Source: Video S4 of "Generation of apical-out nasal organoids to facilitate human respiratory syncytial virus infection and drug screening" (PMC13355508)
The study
The authors grow primary human nasal epithelial cells as 3D organoids without extracellular matrix, and test how culture temperature (32.5°C or the standard 37°C) affects growth and differentiation in several culture formats.

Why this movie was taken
It belongs to the comparison of temperatures in air-liquid interface (ALI) cultures, where cells form a sheet on a porous membrane insert with the apical surface exposed to air. The culture is from nasal donor 1 (37-year-old female, healthy non-smoker), kept at 32.5°C for 42 days; companion movies show day 21 at 32.5°C and at 37°C. The image is a single greyscale transmitted-light view of the live, unstained culture, with no fluorescent marker. Scale bar 100 µm. No clock is printed, and the frame interval and real duration are not given.

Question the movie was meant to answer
Is there any ciliary movement in the epithelium after this culture period at this temperature, and if so, where in the field?

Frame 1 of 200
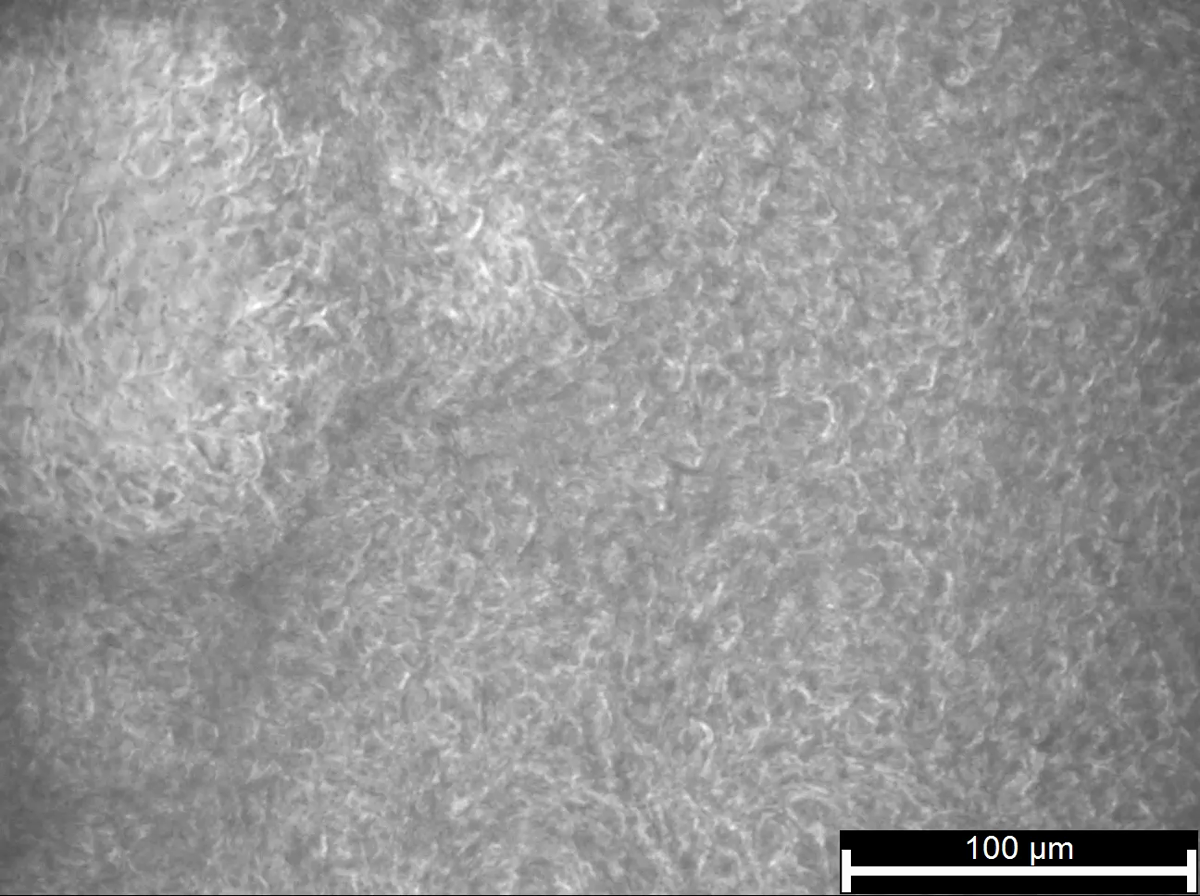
The nasal epithelium has grown into a continuous sheet over its porous insert after 42 days at 32.5°C, close to the temperature of the nasal lining. In such cultures, basal cells on the membrane renew the layer and give rise to secretory cells, which release mucus, and multiciliated cells, each bearing a couple of hundred motile cilia on its air-facing surface. Dynein motors slide the microtubule doublets of each cilium to bend it, typically several to over ten times per second in human airway cells, and the coordinated strokes move mucus along.

Here the cells are packed without an obvious gap, and refraction at their edges and uneven surfaces gives a mesh of curved outlines. The sheet is not uniform: a brighter patch shows smoother texture and fine dark dots, probably membrane pores seen where the epithelium is thinner or sits at another height, though small granules or debris are possible. Its border and the nearby ridges suggest a change in thickness or a fold.

No cilium can be identified, and cell types cannot be assigned without markers. A still image cannot show beating, so the test is whether local, repeated flicker appears in later frames, and whether it is widespread or confined to patches of cells.

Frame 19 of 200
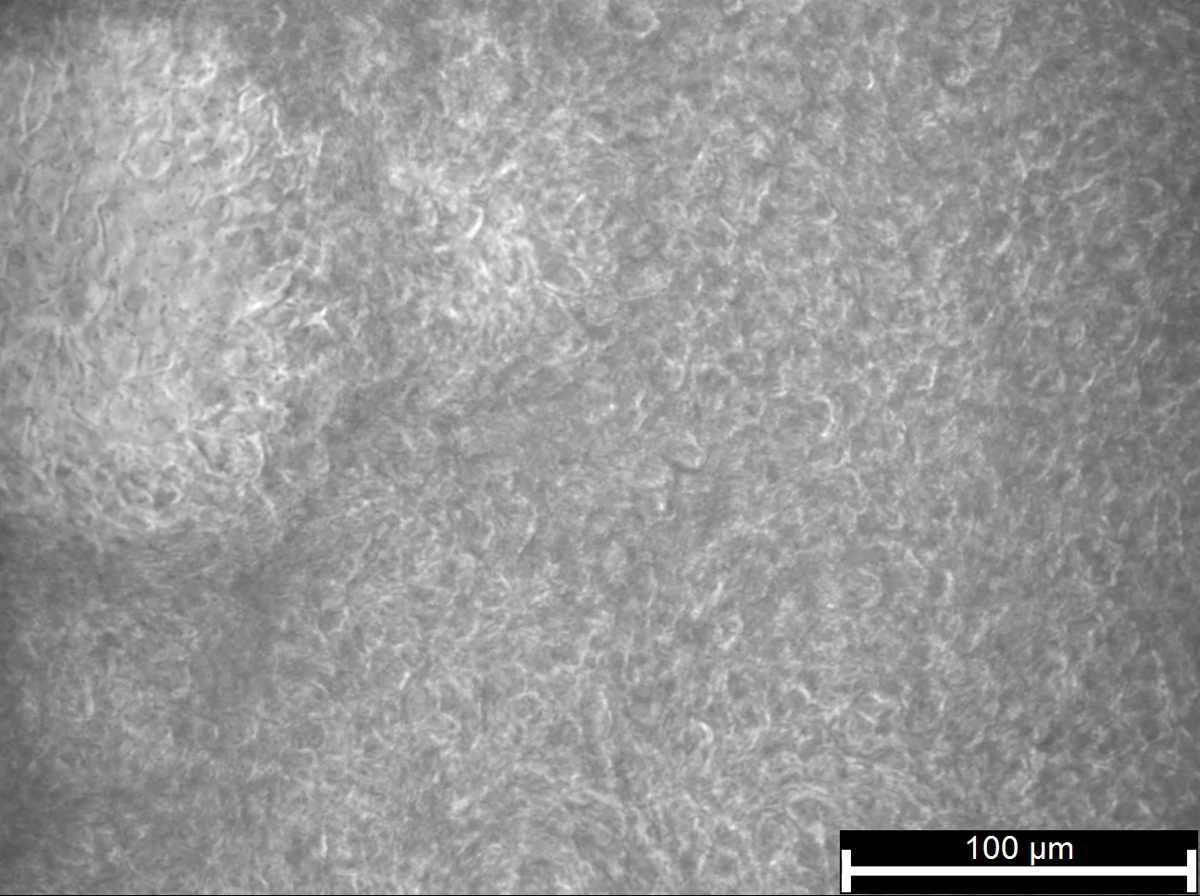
Some cells of the nasal epithelium are already beating. The clearest ones lie beside the bright crescent next to the brighter patch, where a cell surface about 20 µm from the crescent dims and brightens more than twice by frame 19. About 90 µm away, the lower rim of a single cell, roughly 12 µm wide, goes through two slower swings. The cell outlines stay in place, so it is the surface above them that moves, as expected when dynein-driven strokes change how light is refracted above a fixed cell. A shake of the insert or camera noise would not give two places different rhythms.

Most frames come as repeated pairs, so these swings rest on about a dozen separate images and are only a first sign of rhythm. The smooth interior of the brighter patch shows no comparable flicker.

In the dim area beyond the dark band bordering the patch, a U-shaped edge, probably mucus or a loose cell, holds its form. No directed mucus flow is visible.

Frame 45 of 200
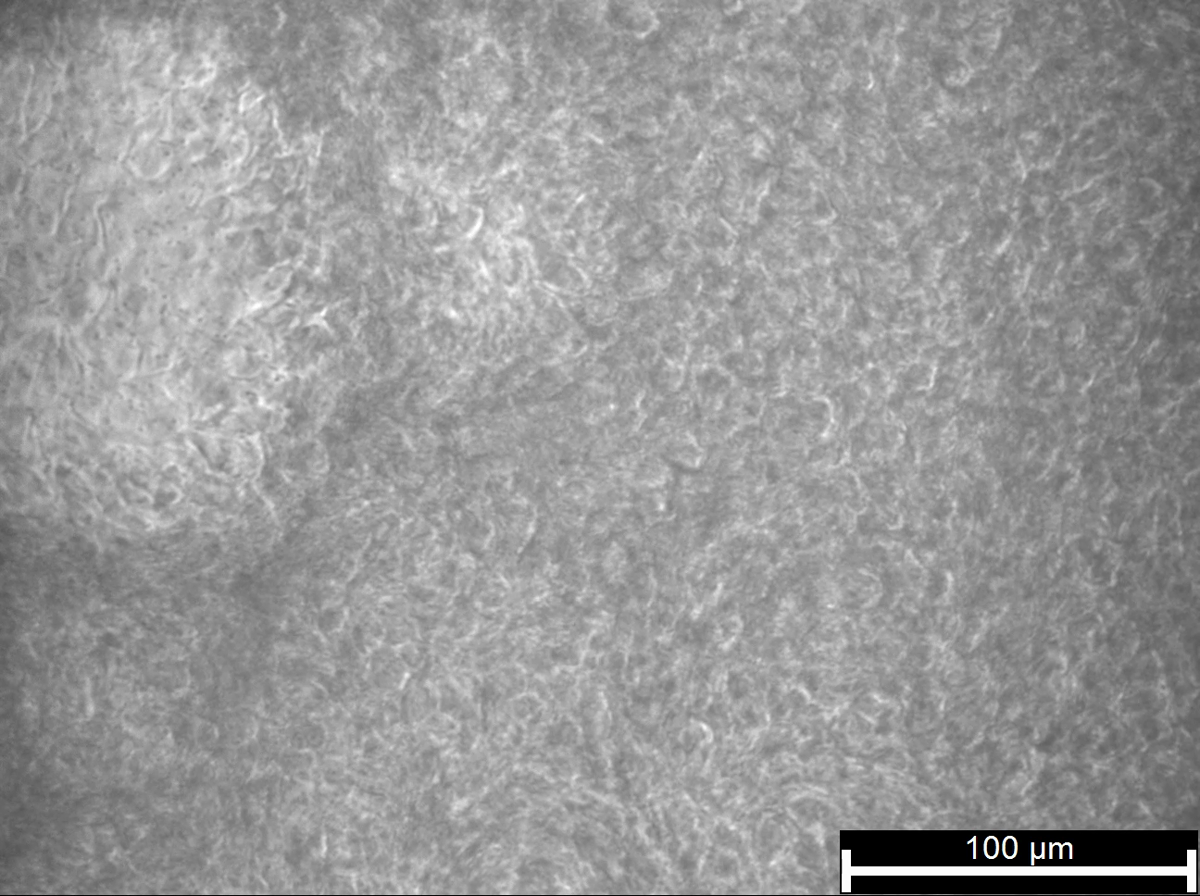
The cilia keep beating, and the repeats now make a rhythm. The outlying cell's rim brightens near frames 19, 29 and 39 and is rising again by frame 45, about one cycle per ten frames. Beside the crescent, cells flicker faster and less evenly. Such regularity in a patch about one cell wide, with fixed borders around it, is best explained by the cilia of a single multiciliated cell stroking nearly together. Passive wobbling or camera noise would not repeat so evenly.

Different rhythms in different cells suggest that each cell sets its own pace rather than following one wave across the sheet. The real frame interval is unknown, so the beat frequency cannot be given. In other human nasal ALI cultures it was 2-5 per second at room temperature and 5-17 at 37°C (PMC12193728).

The small hook-shaped edge near the middle of the sheet keeps its outline. Beyond the dark band, the lower arm of the U-shaped edge has begun to fade.

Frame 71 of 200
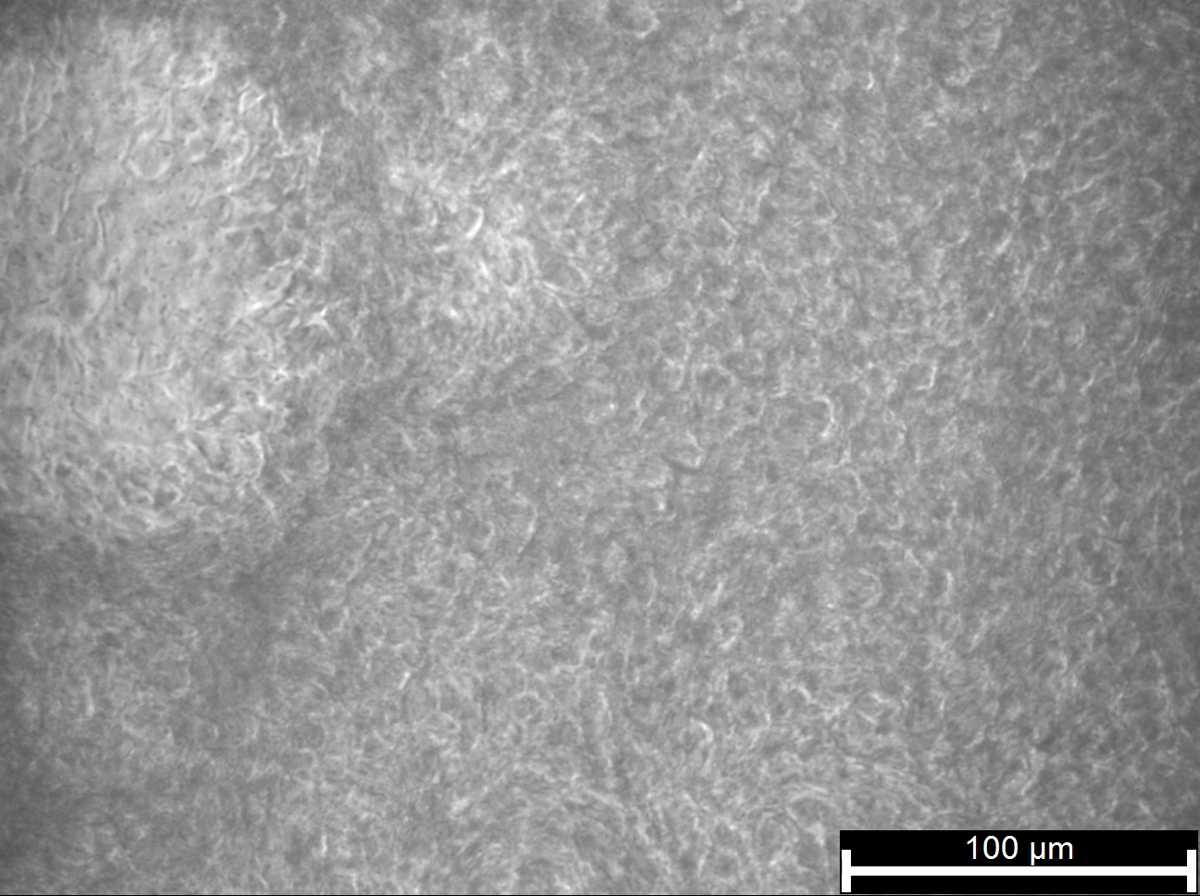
Ciliary beating continues at the same places while the sheet beneath holds still. The outlying cell completes about two and a half more cycles, and cells beside the crescent swing strongly between darker and brighter, for instance around frames 47, 51, 55 and 59. Steady repetition at fixed sites fits multiciliated cells whose basal bodies are anchored in the apical surface, so that the cilia move but the cell does not.

Beating is not limited to these strong sites. Fainter rhythmic flicker also appears in cells of the middle and far side of the field, with a slower cycle of about twelve frames. The interior of the brighter patch remains quiet. Its dark dots, if they are membrane pores, suggest the focus there is near the insert, so cilia above could be out of view.

Beyond the dark band, the lower arm of the U-shaped edge fades further, leaving a mostly straight edge. This slow, one-way change suits deforming mucus or a loose cell better than a stroke.

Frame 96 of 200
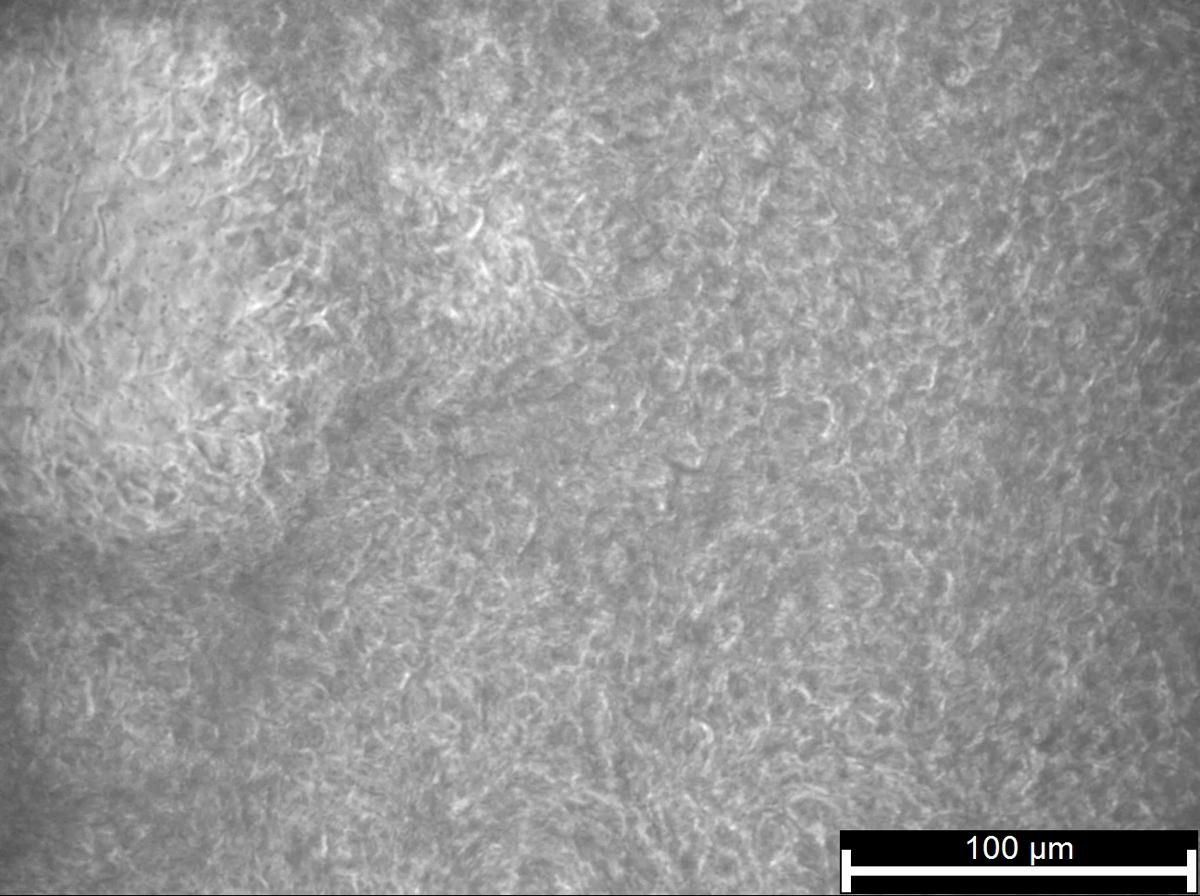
Multiciliated cells keep a steady beat through this interval. The outlying cell's rim brightens near frames 77 and 87 and is rising again by frame 96, so its cycle is still about ten frames. Beside the crescent, a cell surface swings between bright and dark in about eight frames, as at frames 77, 81, 85 and 89, while cells farther across the sheet take about twelve. These stable differences suggest that each cell or small group sets its own beat, and coupling through the fluid has not brought them into step across the field.

The whole sheet jolts slightly near frame 91, probably a disturbance of the insert or stage. Cell borders stay together, so it is not a contraction, and the local rhythms resume with their own timing.

The star-shaped junction, the crescent and the small hook near the middle keep their shapes. No material is carried across the surface, so the beating is seen but mucus transport is not.

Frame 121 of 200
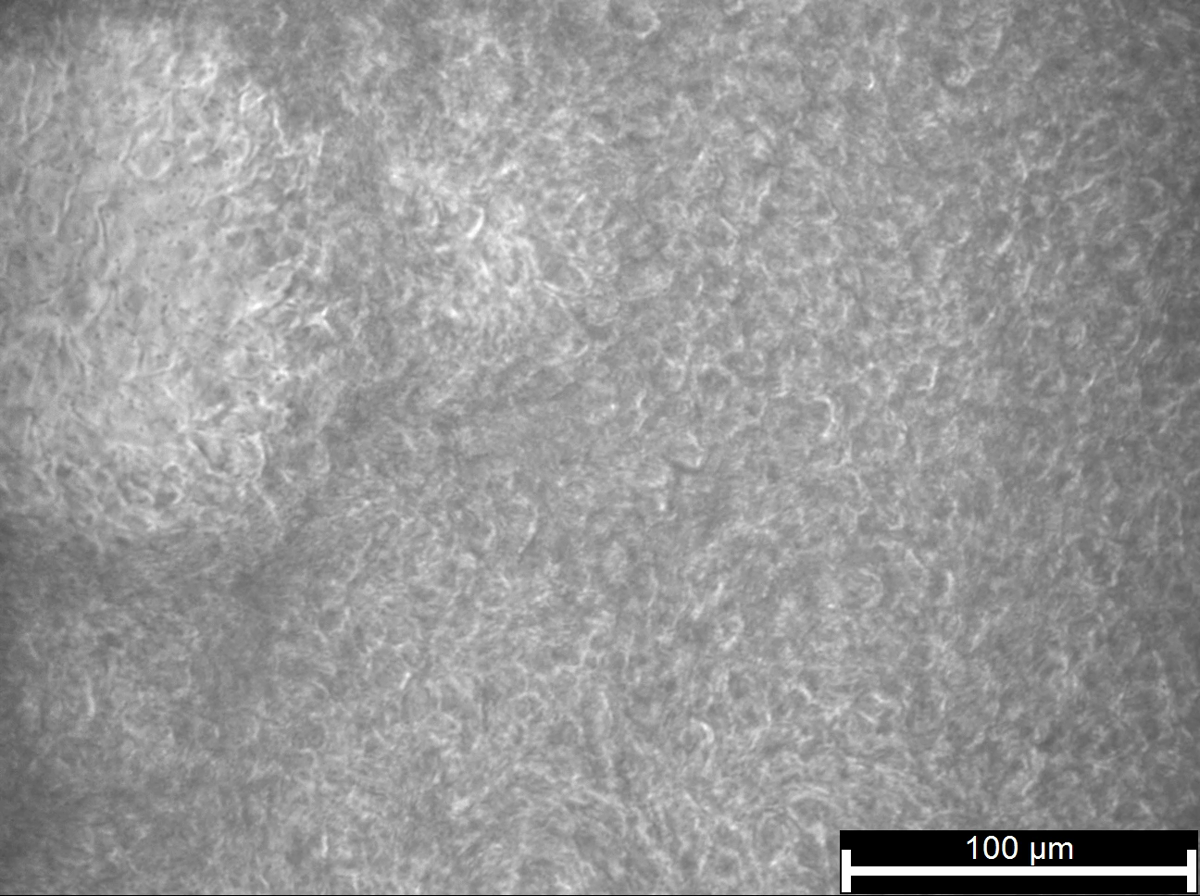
The ciliated patches beat on without slowing. The outlying cell's rim brightens near frames 97, 107 and 117 and is dim again by frame 121, its shape otherwise unchanged. Beside the crescent, cells change several times in the same period. Dynein strokes draw on ATP made in the cell body, so a sustained rhythm is a sign that these cells are metabolically active.

The contrast with the quiet interior of the brighter patch persists. This could reflect non-ciliated cells there, but that region also seems to sit at another height, and cilia outside the focal plane would be missed.

Beyond the dark band, the once U-shaped edge is now a bent strand with a faint tail at its lower end. It has changed shape over a dozen or so beats while the cells around it stayed put, so a deformable mucus strand or loose cell pushed by fluid or cilia is likelier than migration of an epithelial cell.

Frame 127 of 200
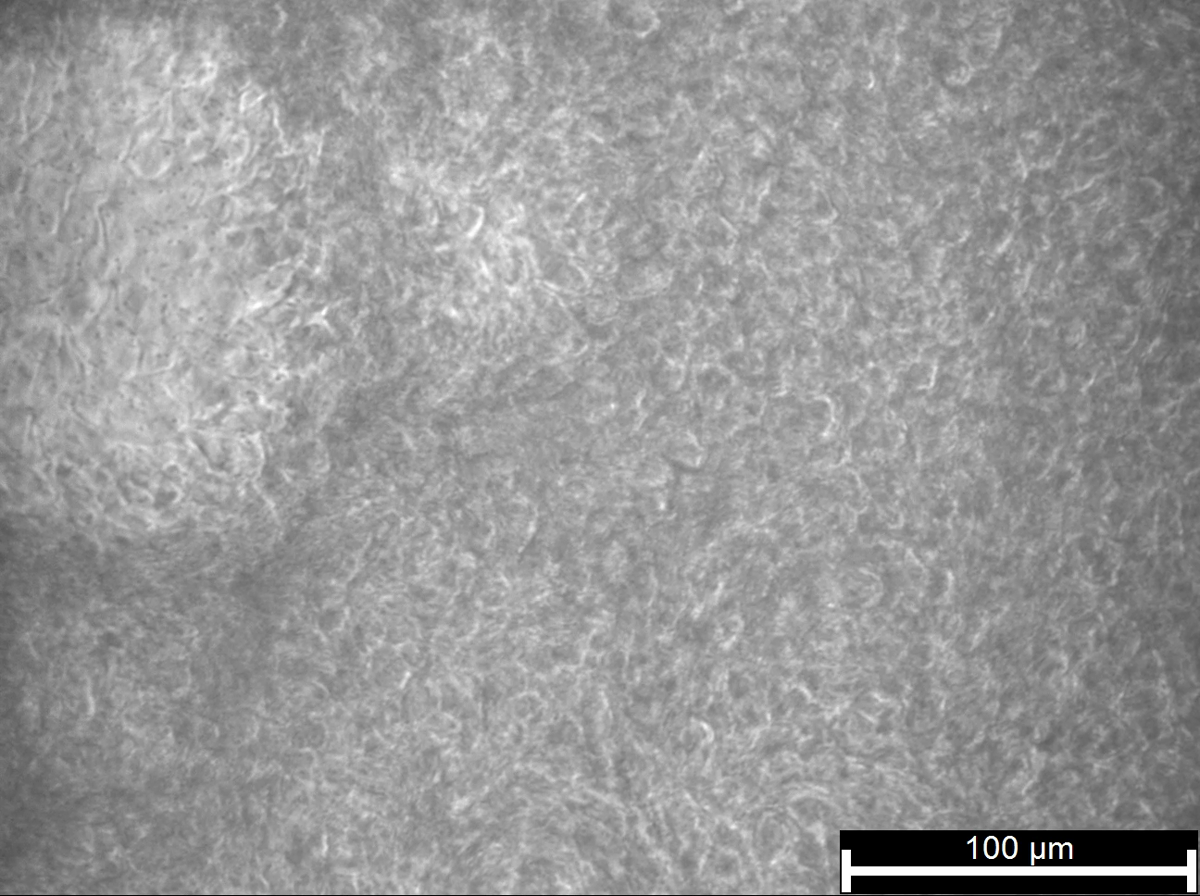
The cilia can be caught within a single stroke cycle over these six frames. The outlying cell's rim goes from dim to bright between frames 121 and 127, while a cell surface beside the crescent goes the other way. The two sites change in opposite directions at the same moment, which a flicker of the lamp or a shake of the insert would not produce. Each site is instead at its own stage of the beat.

The surface contrast probably changes because a field of cilia leans and recovers together, altering the path of light through the fluid above the cell. Seen from above, individual cilia cannot be separated, and the power and recovery strokes cannot be told apart.

The cell borders, the star-shaped junction and the hook near the middle keep their outlines, and the interior of the brighter patch stays quiet.

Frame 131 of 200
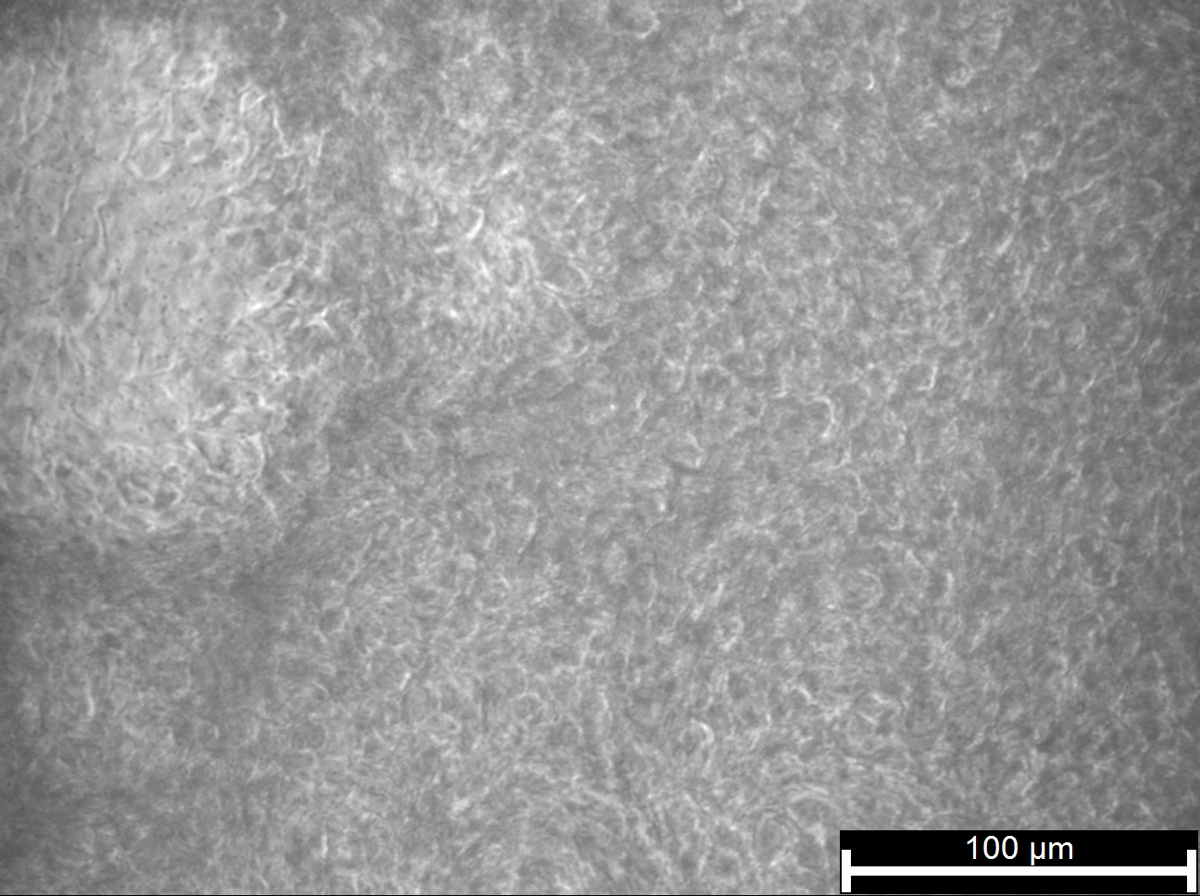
The outlying cell's cilia pass through the quick part of their cycle. Its rim is bright at frame 127, already dim at 129 and still dim at 131, whereas earlier cycles showed it brightening gradually over several images. Airway cilia have a fast power stroke and a slower recovery stroke, so the uneven swing could reflect that asymmetry, but the view from above does not show which phase is which and the optical response need not follow angle evenly.

Beside the crescent, the cells are at another stage, brightening just as the outlying rim dims. The patches are therefore not beating as one unit across the field.

The cell bodies and the hook near the middle do not move visibly over so short an interval.

